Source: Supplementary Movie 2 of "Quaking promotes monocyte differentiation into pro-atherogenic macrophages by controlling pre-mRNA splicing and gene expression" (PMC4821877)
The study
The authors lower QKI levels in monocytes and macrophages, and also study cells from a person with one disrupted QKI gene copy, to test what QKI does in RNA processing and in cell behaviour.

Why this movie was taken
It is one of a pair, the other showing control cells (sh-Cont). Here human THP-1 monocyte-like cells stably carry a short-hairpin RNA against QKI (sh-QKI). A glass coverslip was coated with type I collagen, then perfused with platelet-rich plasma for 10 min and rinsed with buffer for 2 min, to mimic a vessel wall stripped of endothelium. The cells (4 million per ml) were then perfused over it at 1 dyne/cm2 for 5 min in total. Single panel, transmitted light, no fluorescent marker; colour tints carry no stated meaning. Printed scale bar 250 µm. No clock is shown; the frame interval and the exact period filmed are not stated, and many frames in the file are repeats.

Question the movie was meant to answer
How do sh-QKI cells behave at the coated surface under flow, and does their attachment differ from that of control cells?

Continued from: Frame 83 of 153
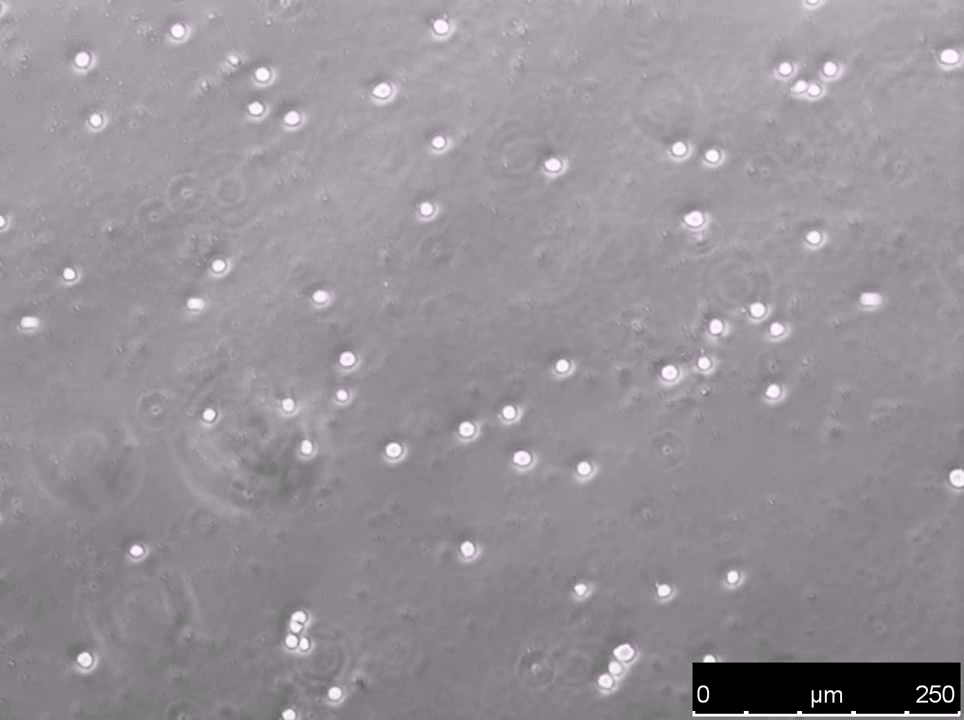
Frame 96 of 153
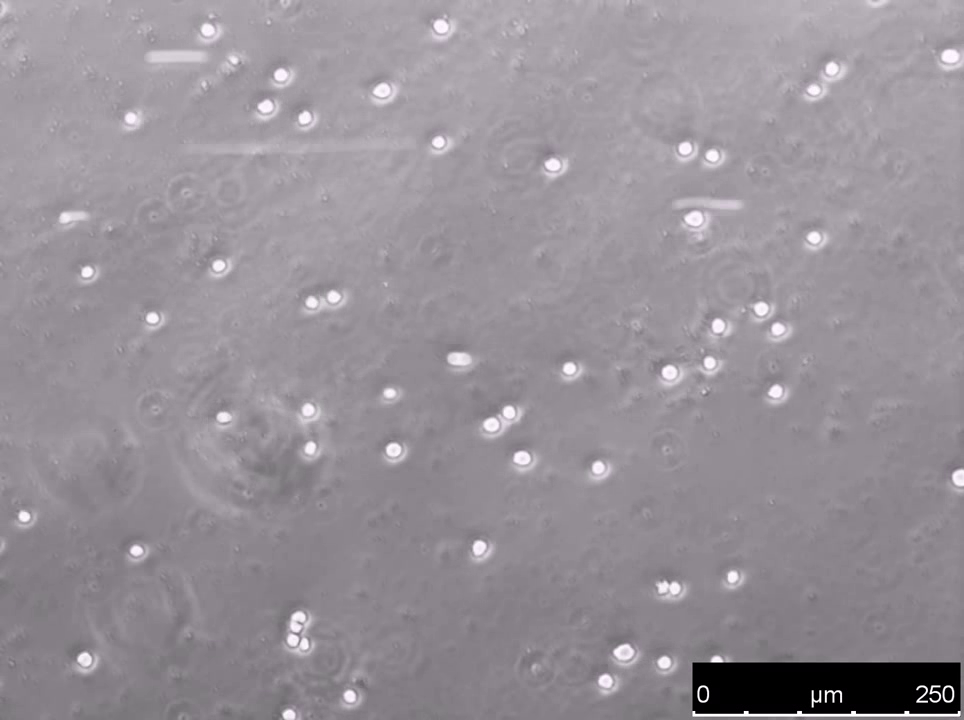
Held sh-QKI cells slow others in passing without retaining all of them. Beside the scale bar, the cell lodged between a stationary pair slips through, moves about 40 µm and then only creeps, leaving the pair in place, so that lodging was temporary. The upper-right cluster loses two members one after the other while two stay. Yet a lower-middle roller, after advancing about 55 µm in one step, slows to about 5 µm on meeting the cell ahead; its departure weakens my suggestion of a ligand-rich spot there.

Holding also fails and reforms without contact. At left, one smeared cell rounds up about 110 µm on and barely moves. An upper-middle cell smears, pauses about 75 µm downstream, then probably streaks past a fixed cell. At upper left, another creeps about 12 µm and probably releases, as if its few bonds ruptured together.

Nearly thirty cells remain fixed and round, so stable holding persists amid exchange, without clear net accumulation.

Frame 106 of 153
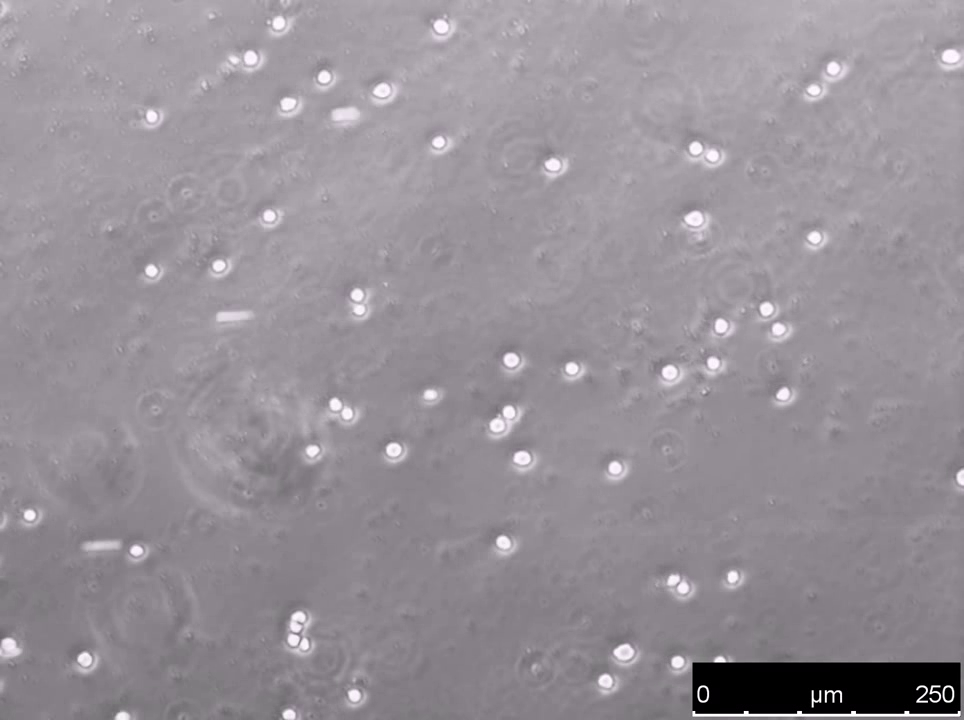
The sh-QKI cells go from free motion to rolling within a step or two, so capture often falls short of arrest. On the left, one smeared cell turns round about 150 µm downstream but keeps sliding, some 17 and then 14 µm in the next two steps, as if bonds kept forming at its front and breaking at its rear. At upper left and mid-field, two other smeared cells stop and then only creep. Conversely, one left-hand cell rolls about 45 µm and then smears as it speeds up, while its neighbour smears and is held again about 60 µm on.

Contact again fails to anchor newcomers: near the left-centre, one meets a slow roller, apparently slips around it and ends just ahead, while in the nearby rolling pair the rear cell draws level with its partner. A compact four-cell chain at lower left stays put, but each member may be bound separately to the surface.

More than two dozen round cells barely move, so exchange continues around a stable subset without clear accumulation.

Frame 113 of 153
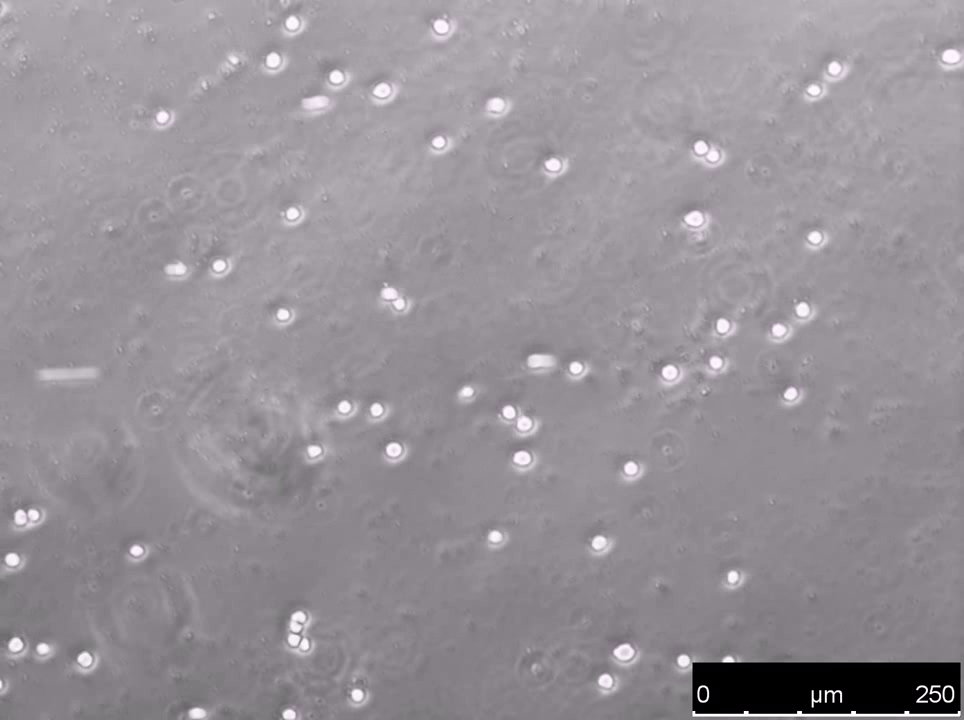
Neighbouring sh-QKI cells now lose, slow and regain their holds together or in turn, yet contact does not keep them joined. A lower-right pair releases almost simultaneously, both members smearing past a held neighbour that stays put, and neither is held again in view; shared weak ligand, or one cell's slip disturbing the other, could explain this. In the rolling pair left of centre, one member slips ahead and smears, then slows as its partner speeds up and rejoins it, suggesting that each makes and breaks its own bonds.

Recapture elsewhere needs no contact: one smeared cell at upper left travels about 120 µm, then turns round and slides some 20 µm, while a lower-middle cell jumps about 80 µm and then only 9. Three others creep a few micrometres before smearing, as if load passed to too few bonds.

Nearly thirty round cells, including the four-cell chain, barely move. Arrivals at the left edge offset losses, so net accumulation remains unproven.

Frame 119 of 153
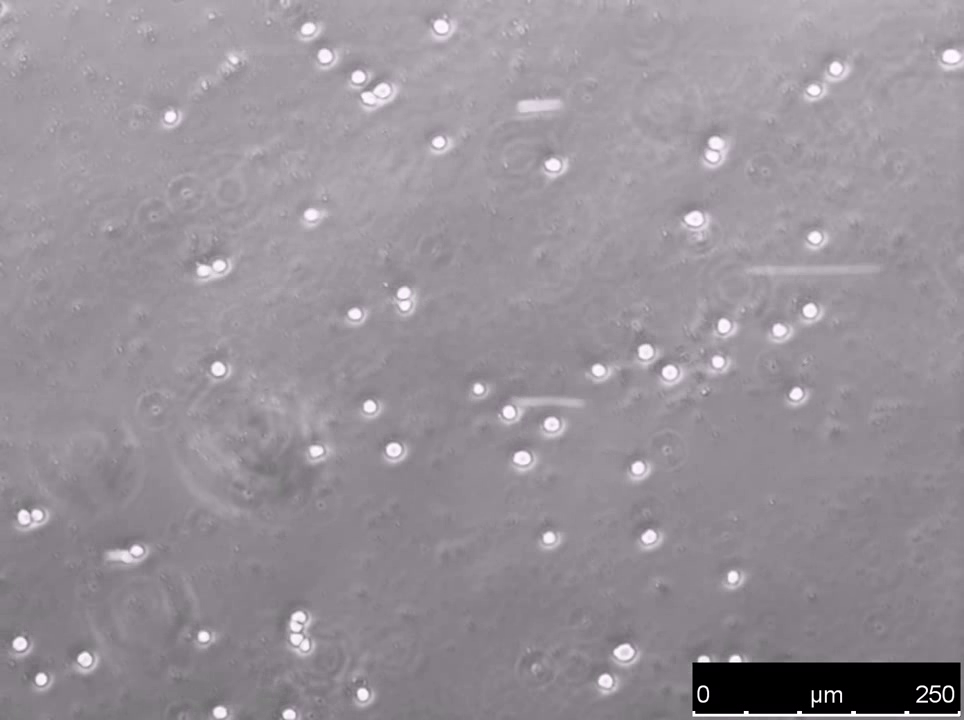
Most of the sh-QKI cells that were loose regain a hold, and they brake sharply, as if several bonds quickly came to share the drag. At the left, one streaking cell goes about 130 µm, turns round, then creeps only 10; another, at lower left, jumps about 145 µm and then 7. A smeared mid-field cell passes its neighbour and slows from about 90 to 9 µm just upstream of a held cell. At upper left, another lodges against a fixed cell and has not yet moved on, where tethering, shared ligand or obstruction could each explain the stop.

Pairs still act as independent adhesions. Left of centre, both partners slip together, but the rear one is held again after about 25 µm while the front one probably becomes the streak far downstream. In two other pairs the upstream cell rolls around its partner without parting yet.

An upper-middle cell creeps about 7 µm, then releases. Nearly thirty cells, including the four-cell chain, stay round and barely move, without clear net accumulation.

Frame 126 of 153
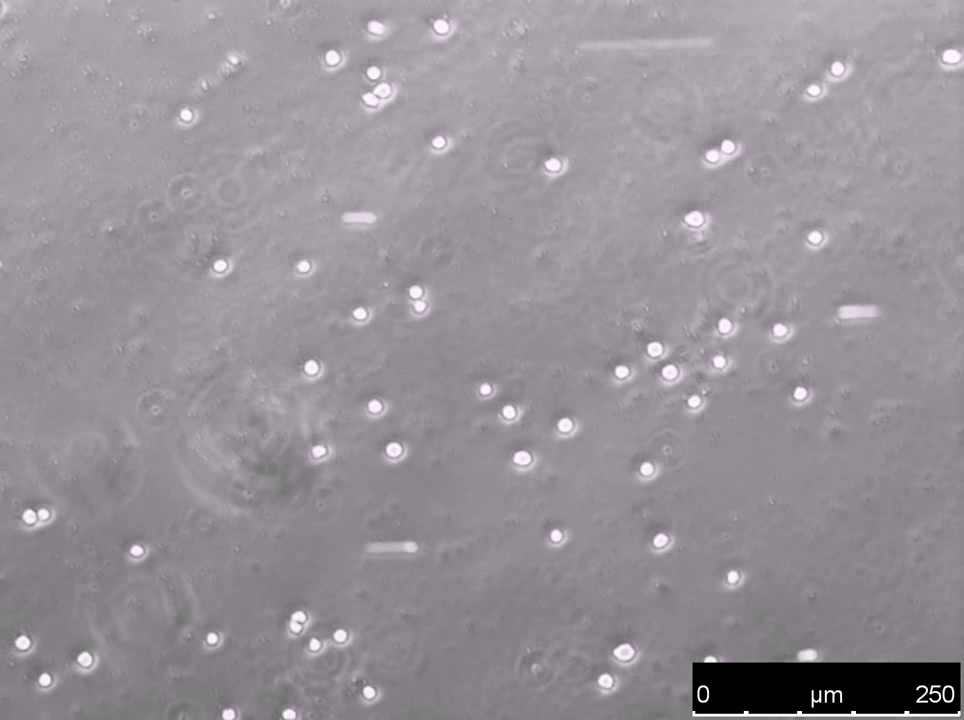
The sh-QKI cells confirm that touching neighbours hold the surface separately: the four-cell chain at lower left finally breaks up, two members staying while one rolls about 30 then 10 µm and another shifts less than a diameter. Left of centre, a pair's rear cell leaves a crescent smear as it swings around its fixed partner, then turns round about 80 µm beyond. At lower left, another newcomer passes a held cell and apparently speeds up into a longer streak. Neither held partner moves, so contact diverts or delays cells more than it captures them.

Recapture continues: the mid-field streak probably becomes the round cell about 130 µm downstream, which then advances only some 8 µm, and a left-hand cell rounds up after about 90 µm. Two others, in the upper left and at right, creep 8–16 µm and then smear away, again suggesting too few bonds.

Nearly thirty cells stay fixed and round, with no clear accumulation.

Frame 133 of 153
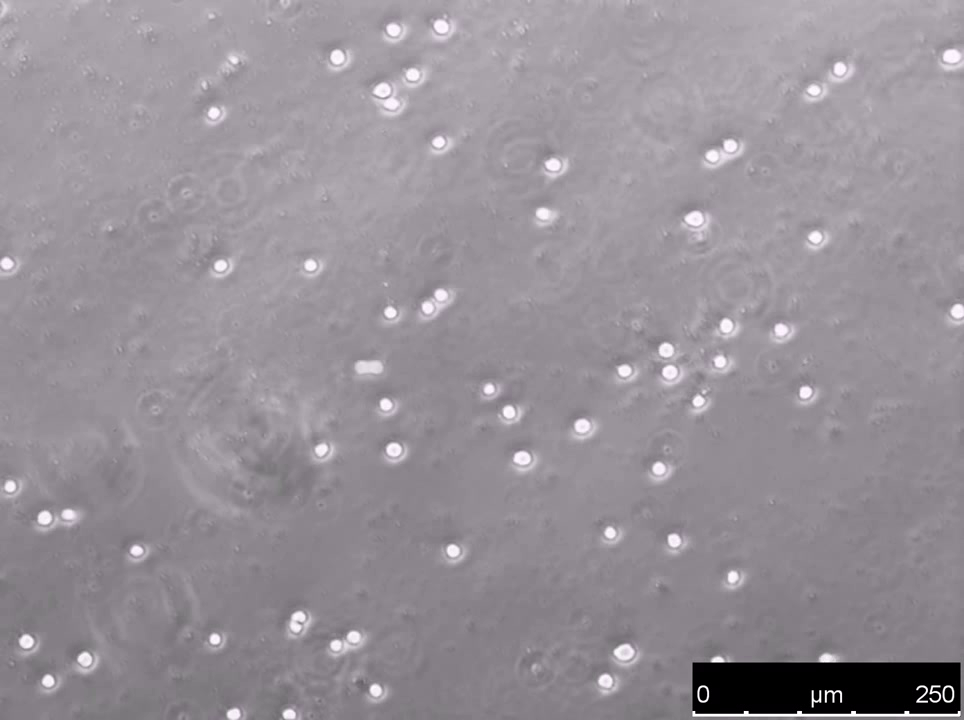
Capture outweighs loss in this interval: several sh-QKI cells regain a hold after sliding tens of micrometres or more, and some then creep only 2–4 µm per step, as if enough bonds had come to share the drag. The lower-middle streak, already brighter at its leading end as if slowing, turns round about 37 µm farther on and then creeps only 2–4 µm. The right-hand streak stops near the edge after about 90 µm, and another in the upper middle turns nearly round after about 170 µm. A lower-middle cell does both, smearing loose and rounding up within about 50 µm.

Held cells are again bypassed. In the upper group, two neighbours roll past a fixed member, one on each side, without moving it, and left of centre one partner slides ahead of the other. Below that pair, a cell creeps 5 µm and then smears, probably from bond failure.

Nearly thirty round cells stay put. Newcomers at the left edge and few losses slightly favour gain, too briefly to show accumulation.

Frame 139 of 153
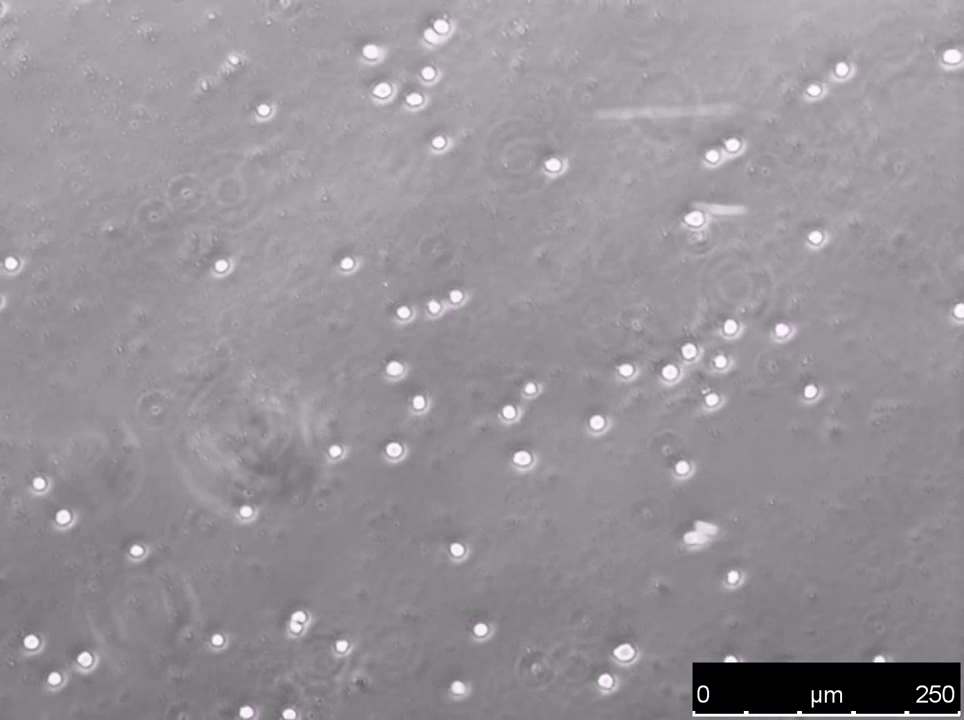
The sh-QKI cells shift towards rolling and slipping, and few of those in motion settle. The upper-middle cell I described as nearly round does not hold: it smears, then streaks past a fixed neighbour after roughly 165 µm, so its braking was only transient tethering. A lower-middle cell stays round through two steps of about 68 and 52 µm, and at lower left the front of a pair breaks away and turns round about 165 µm on. Only the left-centre streak comes nearly to rest, creeping some 6 µm.

At lower right, a released cell smears alongside its slow neighbour, which now smears too. Contact may have dislodged it, a possible exception to earlier passes that left fixed cells in place, though it was already creeping and its bonds could have failed independently.

One long streak probably advances about 500 µm in a single step, showing how strongly even brief bonds slow the rollers. About thirty round cells hold, without clear accumulation.

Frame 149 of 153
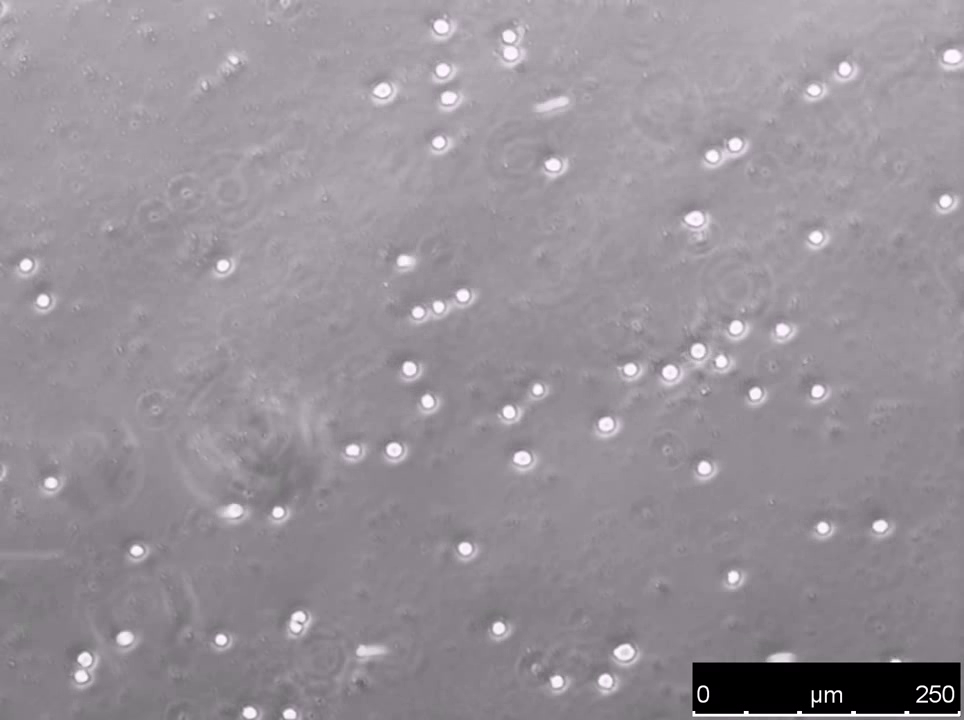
The sh-QKI cells lose and regain hold side by side, again without binding to each other. The lower-right pair that smeared together is carried about 115 µm and turns round in contact. The front cell then ends some 50 µm ahead while its partner hardly moves, so matched release and capture probably reflect shared flow and surface, or one cell hindering the other.

Braking still comes abruptly. At right, the cell streaking past its fixed neighbour rolls about 90 µm in each of two steps, then 14, as if bonds had multiplied. Two upper-group members slip away separately and end side by side, one nearly still and the other sliding about 14 µm in its last step, while an upper-left neighbour smears through three successive positions without settling.

Creep again precedes release: a cell at the grainy patch edges forward, then jumps roughly 35 µm, and a left-hand cell probably streaks about 155 µm before slowing. Nearly thirty round cells barely move, so near the movie's end sh-QKI cells clearly attach, but without clear accumulation; any deficit still needs the control.

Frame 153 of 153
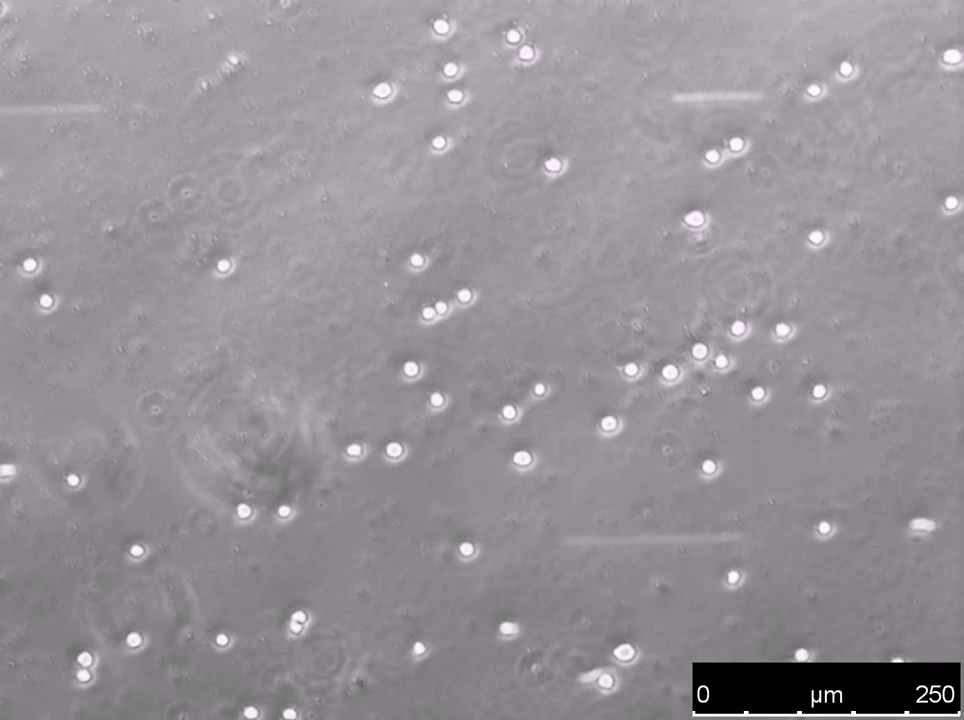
The sh-QKI cells end the movie still exchanging holds, with capture slightly ahead. At least four smeared cells turn round: one near the lower edge after about 45 µm, the others after roughly 8–19 µm. These short distances suggest that new bonds were already braking them. Other holds fail: the upper-middle smear probably becomes a longer streak about 155 µm downstream, one member of the lower-right pair smears while its partner stays, and a cell near the lower edge slips loose and smears against a held neighbour without moving it.

Contact remains a matter of passing. In the upper pair one cell rolls about 15 µm and its partner only 3, while a rear cell in the central trio closes on the next.

About forty of some sixty round cells barely move in this last step, all unspread. Across the movie, QKI-depleted cells can tether, roll and hold at this shear, but many bonds are brief and their number does not grow. In the companion sh-Cont movie about twice as many cells sit in view and most never move, which points to weaker holding after QKI loss, though one field of each cannot prove it.

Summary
On a surface like this one, platelets caught by collagen typically slow monocytes through short-lived P-selectin–PSGL-1 bonds, and integrins then hold them. The movie shows the resulting behaviour but not the molecules.

At frame 1, roughly 70 round sh-QKI THP-1 cells already sit at the surface while others streak past. By frames 6–26 they separate into free, rolling and held states, and cells pass between these in both directions. Round cells fall to about 60 by frame 36 and stay near that number. Capture dominates around frame 43, release around frame 49, and capture again around frames 119 and 133. A chain at lower left, four cells by frame 83, loses two members by frame 126, while two stay to frame 153.

In a single step about two-thirds of the round cells stay put, but only about twenty, roughly a quarter, keep their place from frame 1 to frame 153. None visibly spreads. Times are frame numbers only: the 153 frames hold 47 distinct images, at an unstated interval.

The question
How sh-QKI cells behave is answered: they tether, roll, slip, are recaptured, and in a minority hold throughout (frames 1, 36, 83, 119 and 153 for the lasting subset; 19, 43, 49 and 126 for capture and release). Attachment therefore does not require normal QKI levels, although residual QKI may remain after knockdown.

Whether attachment differs is answered in part by the companion sh-Cont movie. Measured alike, the control field holds about 140 cells, not 70, and about 70% keep their place to the end, against about 25%. In one step about 93% stay put, against 66%, and a held cell jumps 10 µm or more about 0.2% of the time, against 1.4%. So sh-QKI cells are fewer and hold less firmly here. Lack of accumulation is not the difference: the control count is flat too. With one field each, caution is needed: the control surface looks more densely dotted with small deposits, perhaps platelets, its longest smears are shorter, so flow or exposure may differ, and the filmed part of each perfusion is unknown.

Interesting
1. Holding looks weaker after QKI loss. Less active integrin, fewer receptors or sparser surface ligand could explain it. In other work THP-1 arrest on VCAM-1 used long membrane tethers held by several VLA-4 bonds (PMC3656870), so slow creep may also be tether stretching. Sure of the counts, unsure of the cause. Test: both lines mixed, differently labelled, on one surface, with activated-integrin staining.

2. Neighbours diverge on one patch. Of the trio above the grainy patch, one apparently rolls about 35 µm by frame 36, then nearly stops; another creeps about 35 µm over the movie; the third speeds up and is gone from the patch by frame 153. Cell-to-cell differences in integrin activation or QKI level could explain this. Moderately sure of the tracks. Test: a QKI reporter with tracking on uniform P-selectin/VCAM-1.

3. Contact seldom anchors sh-QKI cells: rollers pass, bend around or briefly pause at held neighbours. Of touching pairs at the start, one of five keeps both members in place, against nine of twelve in sh-Cont; but lone cells differ almost as much (about 26% against 70%), so surface holding is the simpler reason. Test: block L-selectin or PSGL-1.

